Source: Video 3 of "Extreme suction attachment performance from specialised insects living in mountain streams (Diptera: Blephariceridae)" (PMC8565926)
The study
The authors examine the structure of the larvae's suction organs, measure attachment forces on smooth and rough surfaces with a centrifuge, and image living organs in contact with smooth and microstructured substrates. Each larva has six ventral organs. Each organ has a suction disc bearing spine-like microtrichia, an outer fringe layer, a central opening with a muscle-driven piston, and a muscle-controlled V-notch.

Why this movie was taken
It shows the contact zone of an organ of a live, wild-collected Hapalothrix lugubris larva on a smooth glass coverslip, in a custom chamber with circulating cooled water. It is greyscale interference reflection microscopy without a fluorescent marker; close contact with the glass appears dark. Single view. The opening label reads "Suction organ attachment and detachment (1/10 playback speed)". Recording was at 30 frames per second; many frames are repeats because playback is slowed. No clock is printed. The scale bar changes during the film; it is 30 µm in the last frame.

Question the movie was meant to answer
How do the parts of the suction disc and their contact with the glass change as the organ attaches and detaches?

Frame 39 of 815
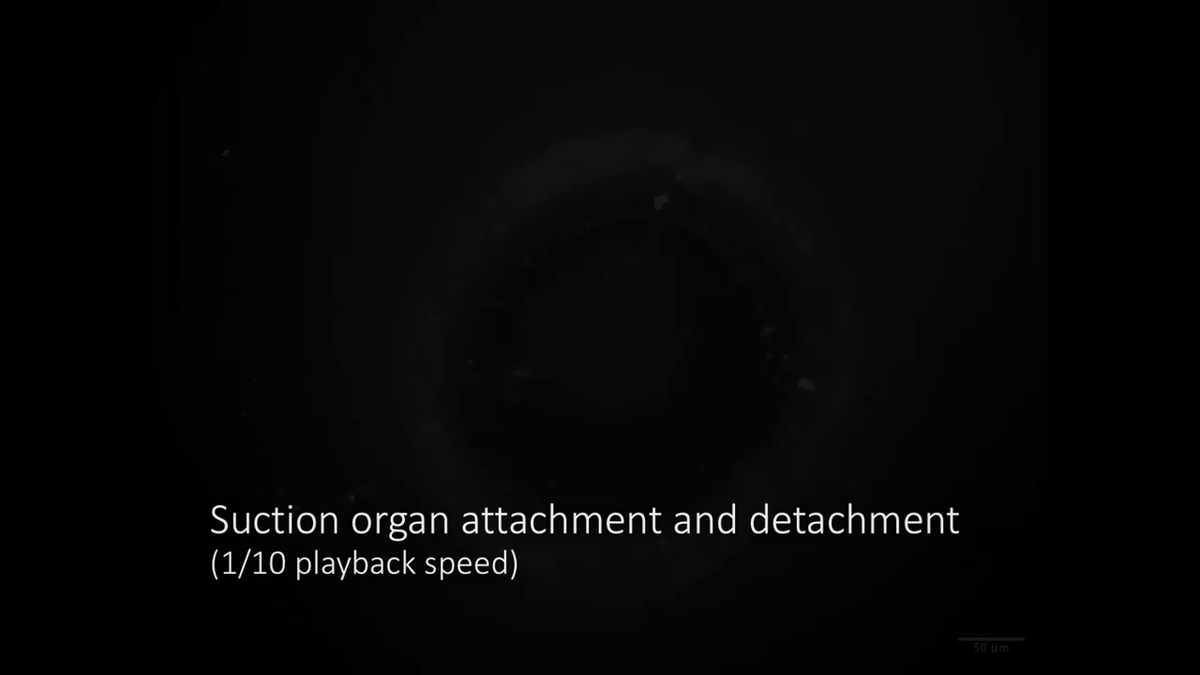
The larva of *Hapalothrix lugubris* holds itself with six ventral suction organs, and this movie looks through glass at the underside of one of them. In such organs, the disc and its outer fringe seal against the surface, and muscles raise the central piston to lower the pressure beneath, so that ambient pressure presses the disc down. The spine-like microtrichia probably add grip against sliding when pushed into contact. To let go, the larva must break the seal, and the muscle-controlled V-notch in the rim is a likely valve: in a related genus, *Blepharicera*, dyed water was seen entering through the equivalent nick just before detachment (PMC7286893). Interference reflection tests this sequence because cuticle in close contact with the glass looks dark, so the order in which rim, microtrichia and notch gain or lose contact can be followed.

At this moment the organ faces the coverslip as a faint, blurred ring roughly 350 µm across around a darker centre. The title fade dims the whole image and the organ is out of focus, so the missing seal line and microtrichia do not show that the disc is detached, and the dark centre cannot be taken as contact. The V-notch cannot be located yet.

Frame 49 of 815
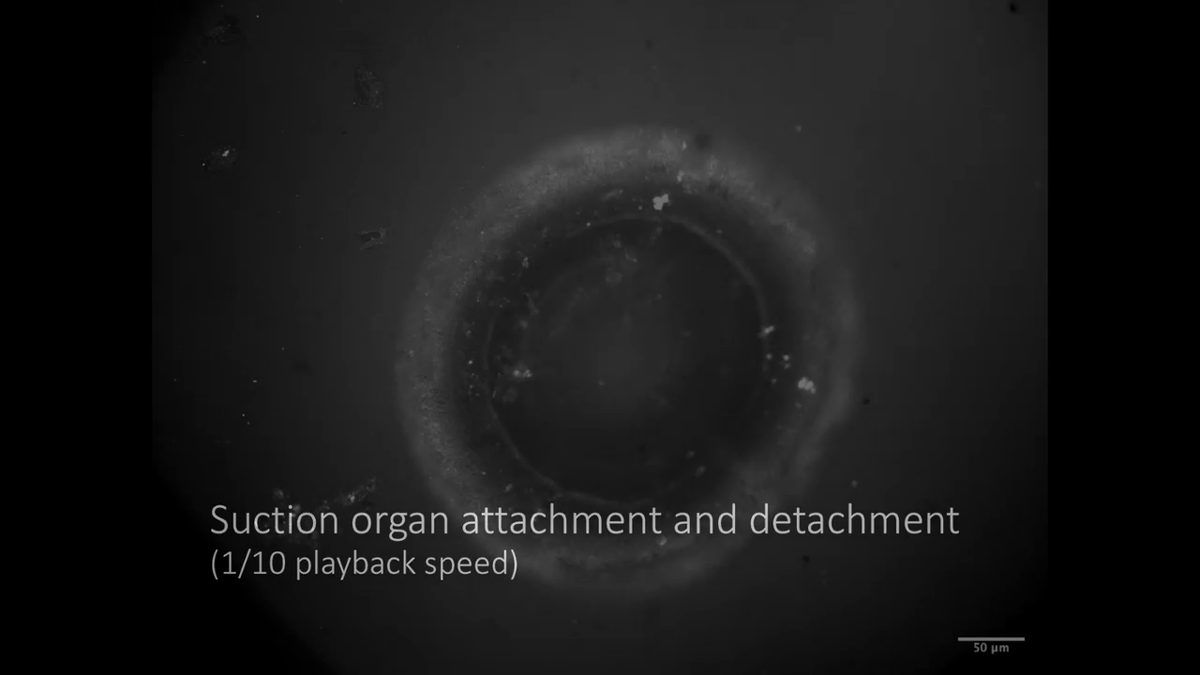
The organ held still over this interval. Its outline and the specks around it kept their places while the title fade lifted, and at one-tenth speed these frames cover only about three-hundredths of a second.

The clearer view shows the disc's concentric build: a broad, finely grained outer band about 350 µm across, probably the fringe and outer disc, then a darker zone and a thin ring about 210 µm across, possibly an inner rim. The outer band is brighter than the surrounding water-backed glass, so much of it is probably close to the coverslip but not in tight contact, with a water film between. The darker interior could be contact or simply recessed cuticle, and without sharp dark points I cannot say the microtrichia are touching.

A short pale break in the outer band lies beside a dark particle on the fringe and does not reach the thin ring, so it is more likely debris than the V-notch, which should interrupt the disc margin. The organ is still slightly out of focus, and the lack of a sharp seal line says little about attachment.

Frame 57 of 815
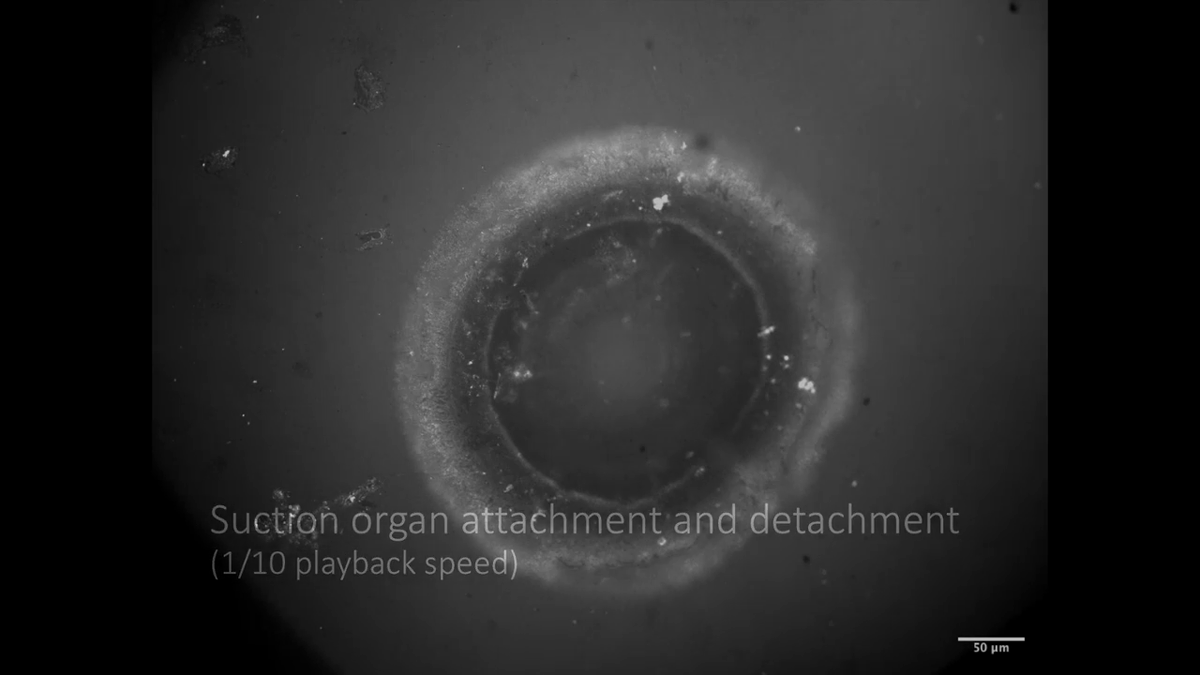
The organ still shows no attachment or release stroke. The outer band and inner ring hold their positions, and the overall brightening comes from the title fade, so it is not a change in contact.

The organ comes into better focus, and on one flank the outer band now resolves into fine, short texture, possibly fringe elements or microtrichia tips, while the opposite flank stays hazy. That difference need not mean a tilted disc: specks on the bare glass are also less sharp on the hazy side, so the coverslip itself probably lies slightly oblique to the focal plane. The disc could therefore be evenly sealed. Its stillness and the broad, darker zone between fringe and ring fit an attached organ, but neither proves suction.

The soft glow inside the inner ring is probably cuticle out of the focal plane, perhaps around the central opening and piston. This favours a recessed interior over close contact as the reason the centre looks dark.

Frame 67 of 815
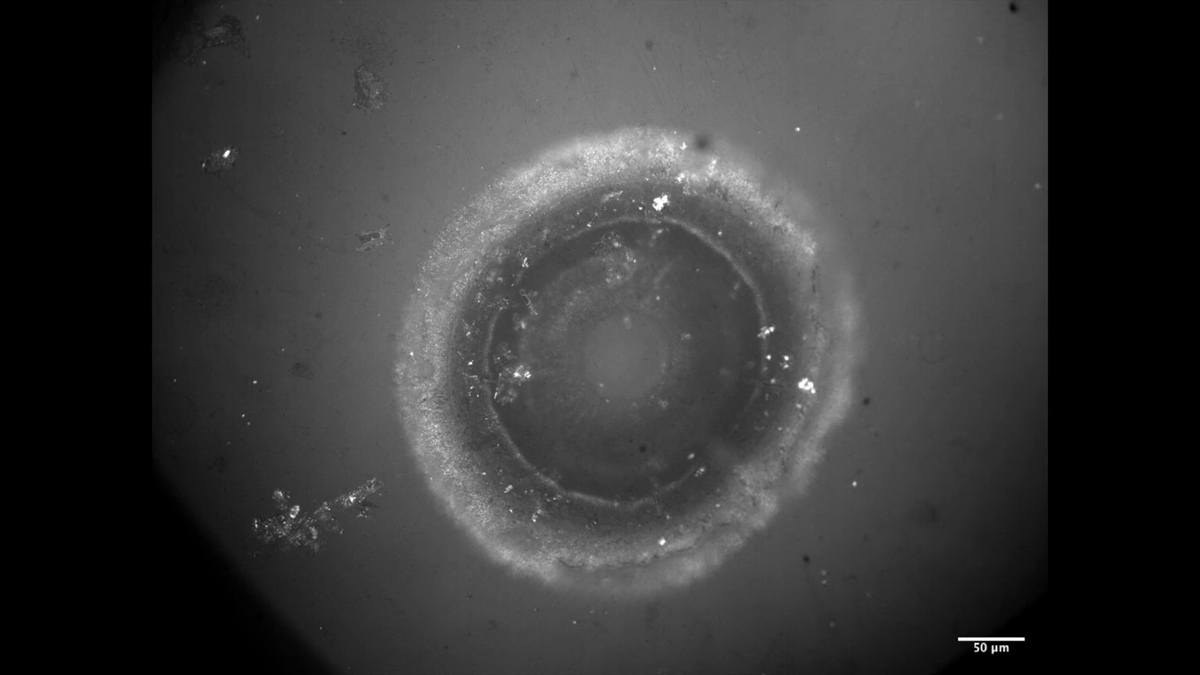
The organ is still holding still over the glass. The fringe, inner ring and central region keep their size and position through the end of the title fade, so neither the disc nor the piston has visibly made a stroke. The extra crispness also sharpens specks outside the organ, so it comes from image quality or focus rather than microtrichia making contact.

The clearer image now shows a round, softly bright area about 65 µm across at the disc's centre. It is probably the central opening or the piston beneath it, and its softness fits cuticle recessed above the glass.

The thin inner ring is interrupted at one place by a narrow, hazy radial stripe that runs outward to the fringe. This is the likeliest V-notch, seen as two facing edges with almost no gap, so it is probably shut. One flank of the fringe stays hazy, but the bare glass beside it is also out of focus, so this is no evidence that the fringe is lifted there. A still disc with a shut notch fits an attached organ, although no continuous dark contact band marks the seal.

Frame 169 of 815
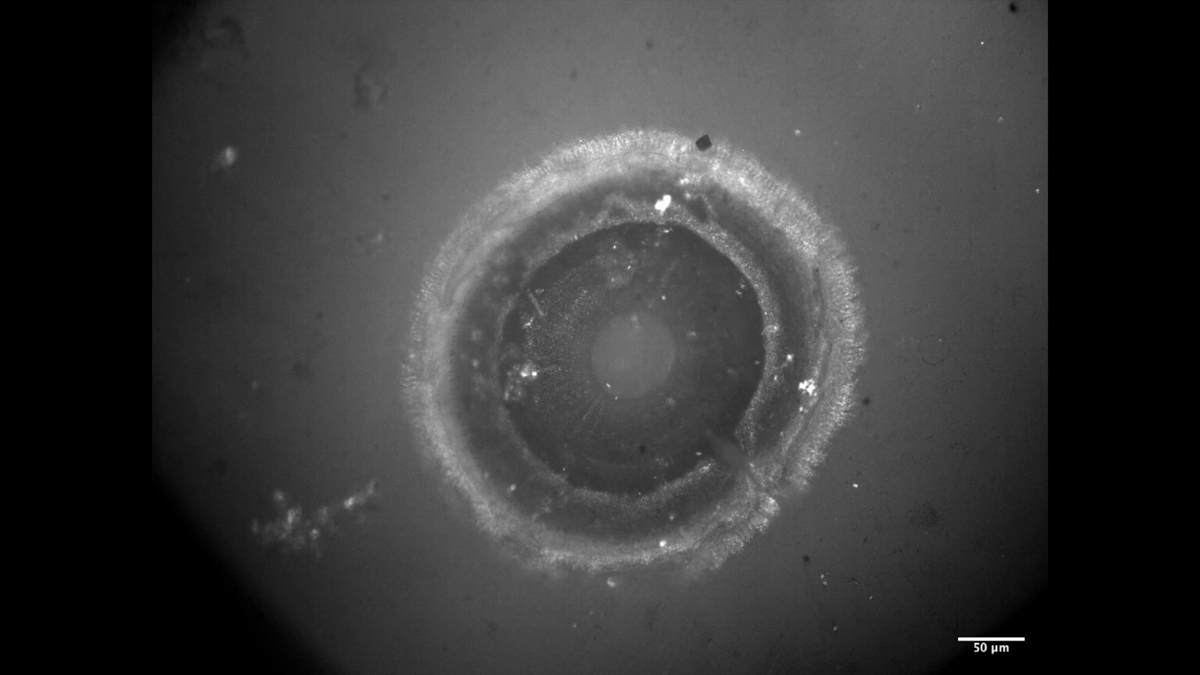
The organ is probably attached and begins to loosen. For most of this interval the fringe and disc stay in place. Fringe elements, the edge of the central opening and fine radial rows around it sharpen while debris on the glass blurs, so refocusing explains this new detail. The rows and dots are probably microtrichia or their supporting cuticle, but they do not show the dark points expected of tips in contact.

Late in the interval the glass debris keeps a steady blur, yet the inner rim still broadens, from a line about 6 µm wide at the start to a grainy, locally wavy band of about 13 µm. That late part is a real change in the disc margin, probably as muscle pull or reduced suction unloads it and lets it tilt. In the last recorded step the disc and opening also slide 2–4 µm while most of the fringe barely moves, so the flexible disc shears relative to its outer edge.

The radial stripe through the inner rim, the likely V-notch, sharpens into a cleft that reaches the fringe, and the rim end on one side bends toward it. The opening keeps its size, and no piston stroke is evident.

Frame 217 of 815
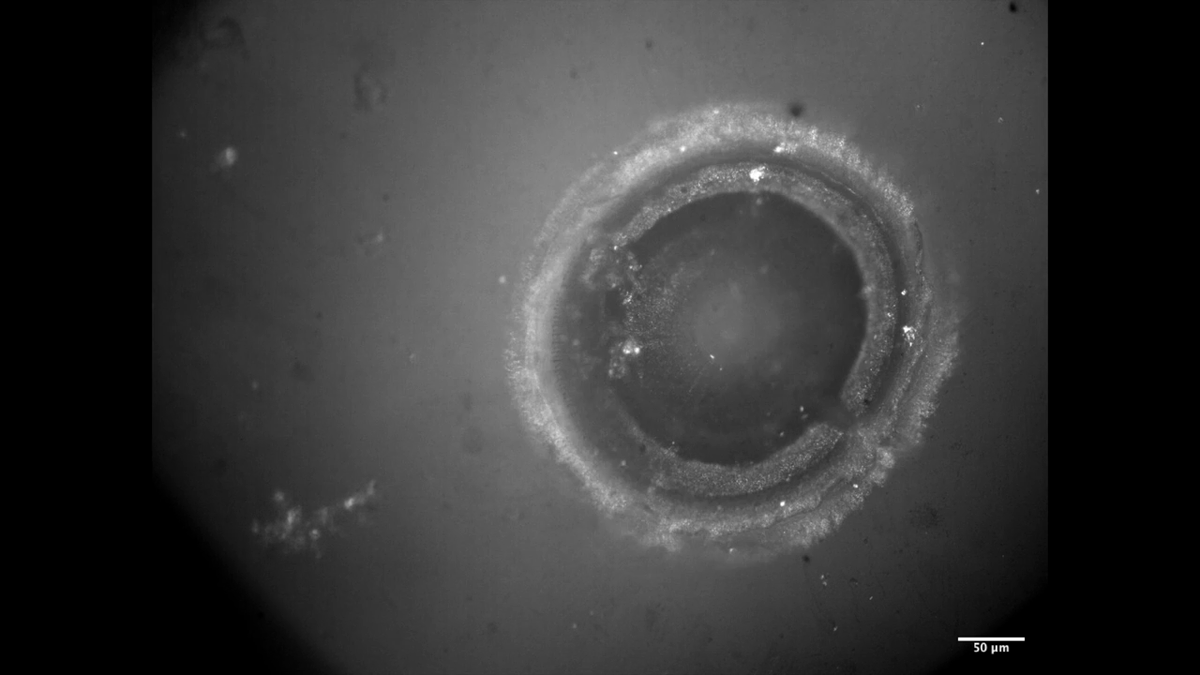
The organ lets go and shifts to a new spot, with the lift centred on the V-notch at first. In one recorded step the cleft becomes a blurred gap as the rim and fringe on both sides of it leave focus, and the whole disc already slides roughly 10 µm. The camera is too slow to say whether notch opening or sliding came first. The lift then spreads along the flank on one side of the notch, and a taut fold marks where lifted and lower margin meet. Muscles probably pull the notch open to let water in and equalise the pressure, with elastic recoil or body pull peeling the disc.

The organ moves about 80 µm past stationary debris within roughly 0.2 s of real time, at up to about 0.7 mm/s, and the peeled flank leads. The fringe on the trailing flank slides along with the disc instead of staying anchored, so grip is lost there too, although that side remains in view close to the glass.

At the new spot the peeled flank comes back into focus and the notch is again a narrow gap. The inner rim is at its broadest, a grainy band about 20 µm wide, and the centre is hazy, which argues against full suction yet.

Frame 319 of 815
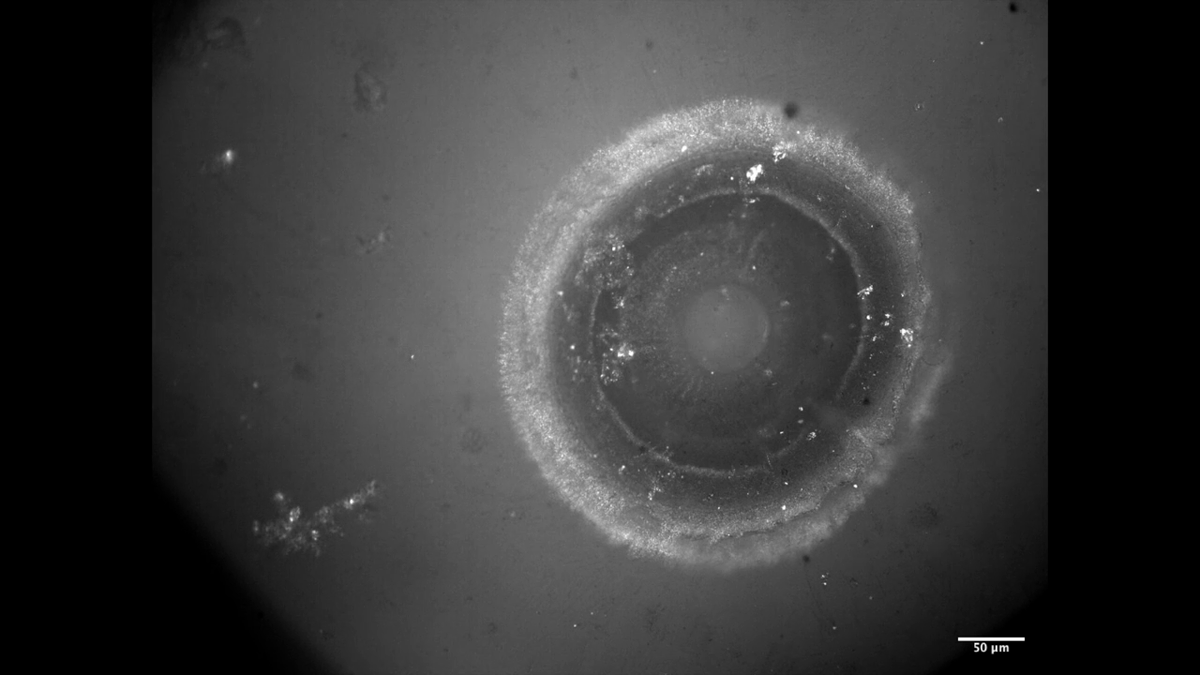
The organ is reattaching: the disc flattens onto the glass and probably draws down its suction seal. In the same recorded step the central opening regains a crisp edge and the broad grainy inner rim starts to shrink. Beside the notch the rim falls from about 20 µm to a thin line in a little over 0.1 s of real time, and the opposite side follows within roughly 0.3 s, so the margin settles progressively around the disc. Debris on the glass keeps the same blur while most of this happens, so refocusing does not explain it. A wide dark zone spreads between the rim and the fringe, and more of the outer disc is probably in close contact. The fringe spreads outward by several micrometres and its folds on the notch flank mostly smooth out. The rim ends at the V-notch draw into thin lines, leaving a faint blurred stripe, consistent with closure.

The organ then stays put, and later sharpening is partly due to refocusing. Piston lifting could lower the pressure, but body pressure could contribute, and the opening keeps its width of about 65 µm with no clear stroke.

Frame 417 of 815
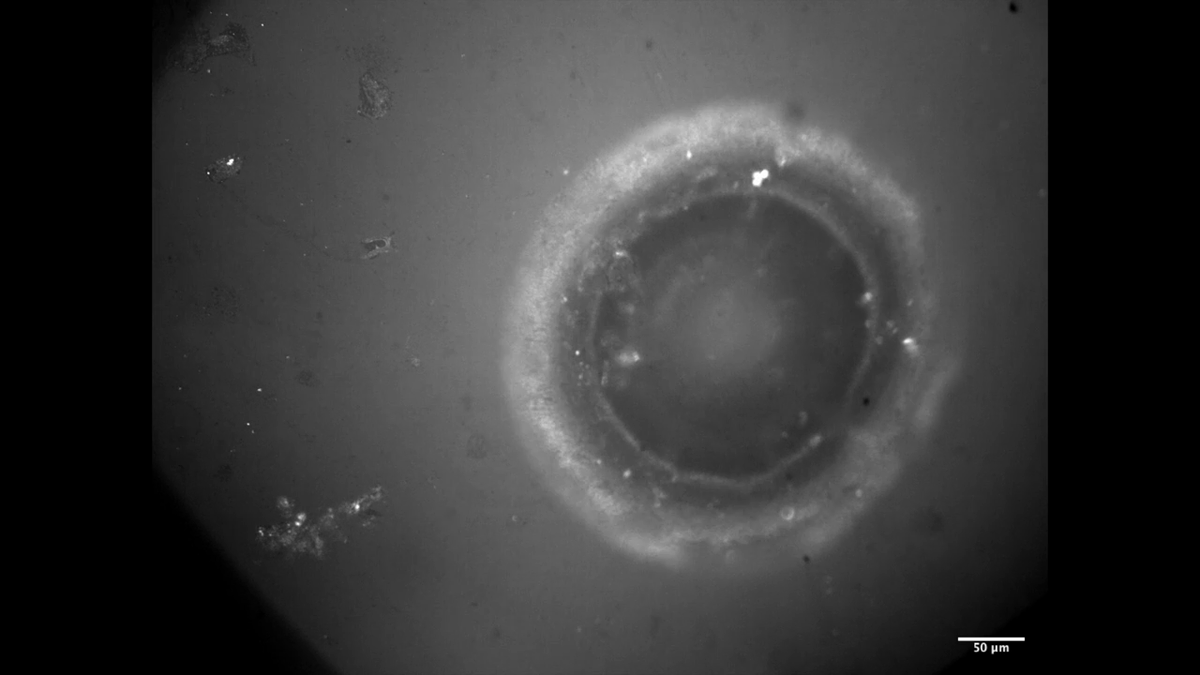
The organ keeps its place and shows no sign of letting go. Over roughly 0.3 s of real time no flank peels and the rim ends stay beside the hazy stripe of the V-notch, with no clear opening. Near the end the organ and the debris on the glass shift together by about 3 µm, so the coverslip or stage moved and the grip did not slip.

The inner rim changes from a thin line to a smoother, more angular one, the central opening loses its edge, and finally the fringe blurs. All of this runs alongside a refocus toward the glass, in which debris on one side sharpens steadily. The organ had the same smooth rim and soft centre in the first frames, when the focus was similar and it was also still. The change is therefore probably optical and gives no evidence that the disc is easing out of contact.

The one structural hint is that the opening is sharp at a different focus from the glass debris and fringe, which fits a disc centre recessed above the margin. No piston stroke can be read.

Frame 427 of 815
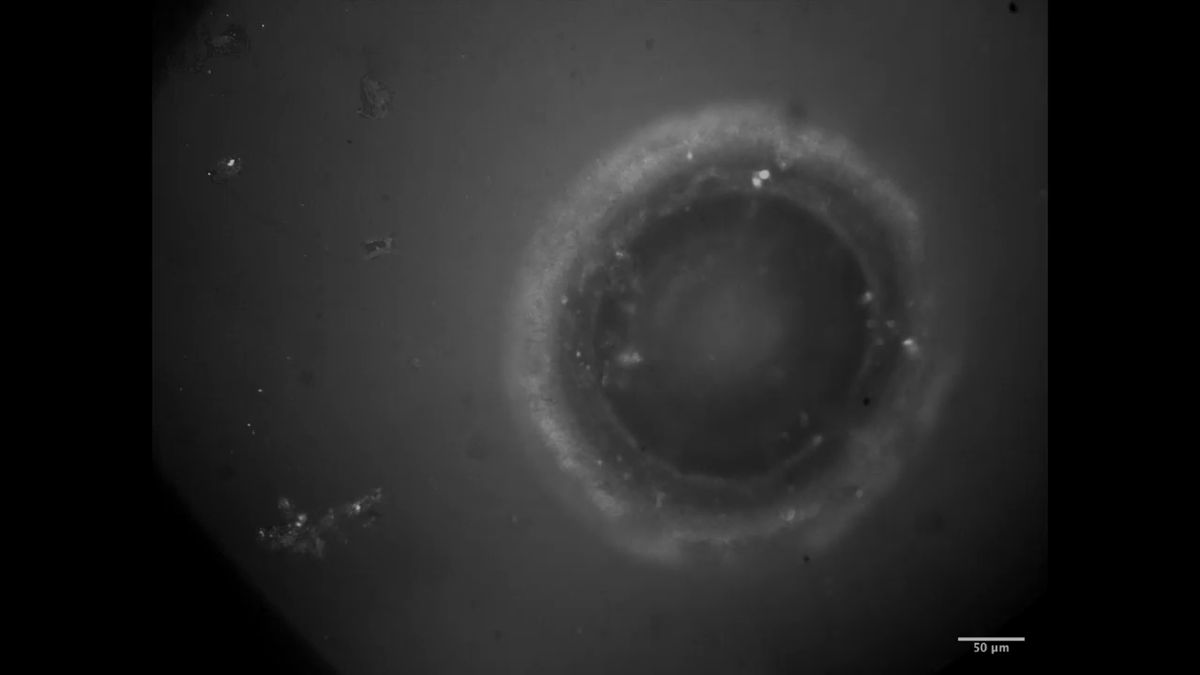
The organ holds its place and shows no further attachment or release. The fringe, the angular inner rim and the hazy stripe at the V-notch keep their shape and their position relative to debris on the glass. The darkening is a fade-out, because the scale bar dims with the disc, so it cannot be read as cuticle coming into closer contact.

No peeling has begun at the notch. These frames cover only a few hundredths of a second of real time, however, while the earlier release and shift took about 0.2 s, so this short hold cannot show whether the larva was keeping its suction or about to let go. The central opening is still too blurred to reveal the piston's position. The segment ends with the organ resting at its new site, probably still attached, though the strength of the seal is unknown.

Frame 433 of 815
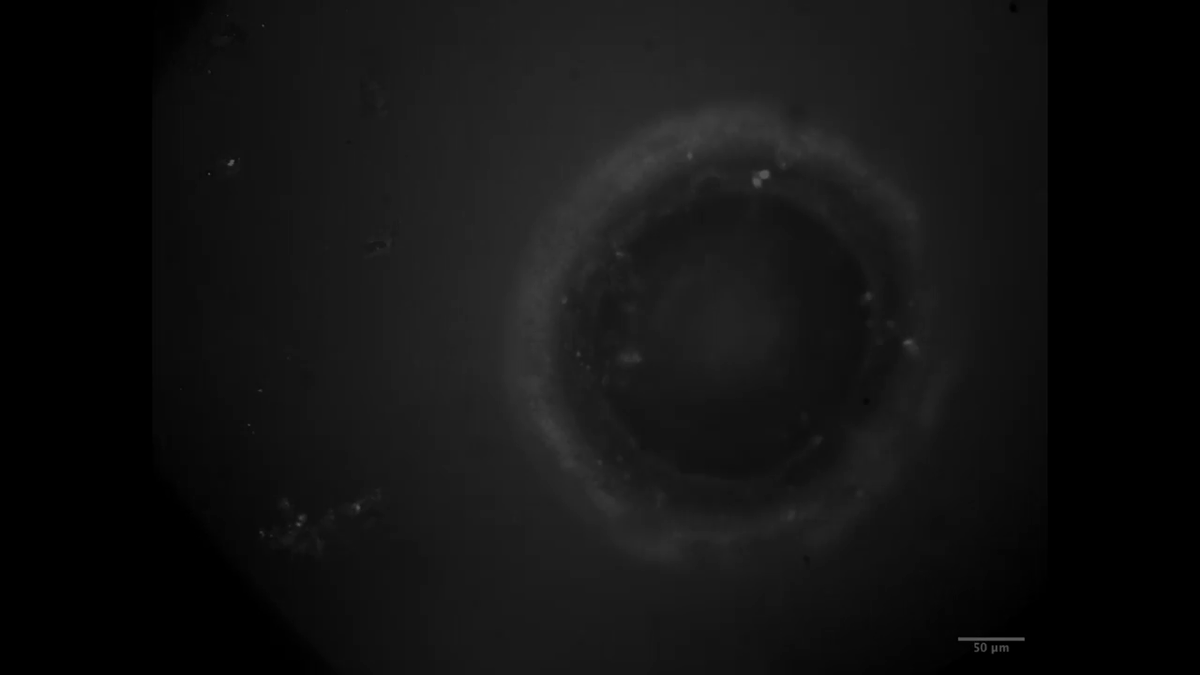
The organ's behaviour cannot be followed further here, because these frames repeat a single recorded image while the fade-out continues. The fringe, the angular inner rim and the rim ends flanking the V-notch are therefore identical in place, and this is no evidence of a firm hold. The scale bar dims along with the disc, so neither the darker interior nor the loss of fine fringe texture reports a change in contact or in the microtrichia.

The last recorded view leaves the organ at its new site with no peeling at the notch, so it probably remains attached. Whether the piston is still holding low pressure beneath the disc cannot be read.

